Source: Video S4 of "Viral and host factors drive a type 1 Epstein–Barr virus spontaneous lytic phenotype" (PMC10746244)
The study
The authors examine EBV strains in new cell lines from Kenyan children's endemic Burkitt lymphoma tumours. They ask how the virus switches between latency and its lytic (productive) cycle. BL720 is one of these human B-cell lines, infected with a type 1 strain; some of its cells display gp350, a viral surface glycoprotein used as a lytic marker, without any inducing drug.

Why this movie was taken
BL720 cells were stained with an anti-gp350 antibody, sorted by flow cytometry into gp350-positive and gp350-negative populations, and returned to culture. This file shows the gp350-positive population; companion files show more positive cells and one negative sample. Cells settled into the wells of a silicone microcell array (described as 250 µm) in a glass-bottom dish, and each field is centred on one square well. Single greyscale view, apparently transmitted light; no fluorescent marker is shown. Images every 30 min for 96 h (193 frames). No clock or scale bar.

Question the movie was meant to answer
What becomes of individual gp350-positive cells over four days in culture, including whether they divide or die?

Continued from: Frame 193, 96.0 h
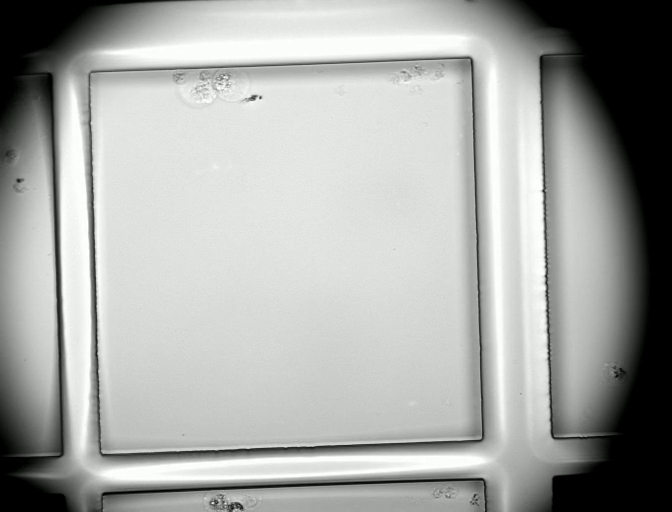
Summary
Burkitt lymphoma B cells carry EBV mostly in latency and can proliferate with it; full lytic replication, by contrast, usually halts host division and kills the cell. Surface gp350 suggests lytic entry, but this movie carries no marker of lytic stage. About six sorted cells began in the well. One probably crawled around it during the first 3 h, another broke down by 4 h, and the migrator blebbed at 4 h and was granular fragments by 5 h. A third ballooned between 6.5 and 8 h, so by 16 h only one founder was clearly alive. That cell kept changing shape, was round at 21.5–22 h, and by 22.5 h had very probably divided. Its two daughters stayed motile until about 47 h, then became smooth spheres about 20 µm across (if the well is 250 µm wide) and never divided. One bulged from 64 h and was a full balloon by 71 h; the other showed clumped contents from 77 h and was an expanded envelope by 82–87.5 h. At 96 h no visibly viable cell remained there.

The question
The movie answers partly. Most gp350-sorted founders in this well die without dividing, nearly all within 16 h. One very probably divides between 22 and 22.5 h, where a rounded cell is replaced by two bodies that both stay active until about 47 h. Neither daughter visibly divides, and both almost certainly die (64–72 h and 77–87.5 h). In the well below, another cell very probably divides at 13.5–14 h, and both its daughters are dead by 21 h. Sorting positive therefore need not block mitosis, but no lasting lineage forms in this central well. That outcome is not general: in the four companion gp350-positive fields, clusters of apparently living cells remain at 96 h, and one appears to grow from about three cells to ten or more. In the companion gp350-negative field cells also multiply, yet many are ghosts or granular by 96 h. Death has no viability dye, and gp350 is not followed, so viral lysis, sorting damage and isolation stay unresolved.

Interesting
1. The daughters enlarged in a step. Each measured about 15–17 µm from 31 to 46 h and 19–20 µm by 48 h, as crawling stopped, and then held that size for some 15 h without dividing. This is too fast for ordinary growth; water gain or flattening with loss of polarity is likelier. I am fairly sure of the step, unsure of the cause. Quantitative phase imaging, which separates dry mass from volume, with a late-gene reporter would test it.

2. Three cells in this well balloon into pale envelopes around a granular clump, and a similar ghost persists in the well below. The same form appears in the gp350-negative field at 73–80 h, so it is not specific to gp350-positive cells. It suggests failed volume control, through necrosis or late apoptosis, with or without lytic infection. I am confident of the form, not the pathway. Annexin V, a membrane-impermeant dye, and caspase or viral polymerase inhibitors could separate these.

3. Sisters die alike. The central pair stay together from birth and die the same way, about 13 h apart; the pair in the well below die within a few hours of each other. They may inherit a damaged or lytic state, or share a harmful environment. This is speculative from two pairs. Comparing death times of sisters with unrelated neighbours across many wells, with gp350 imaged live, would test it.

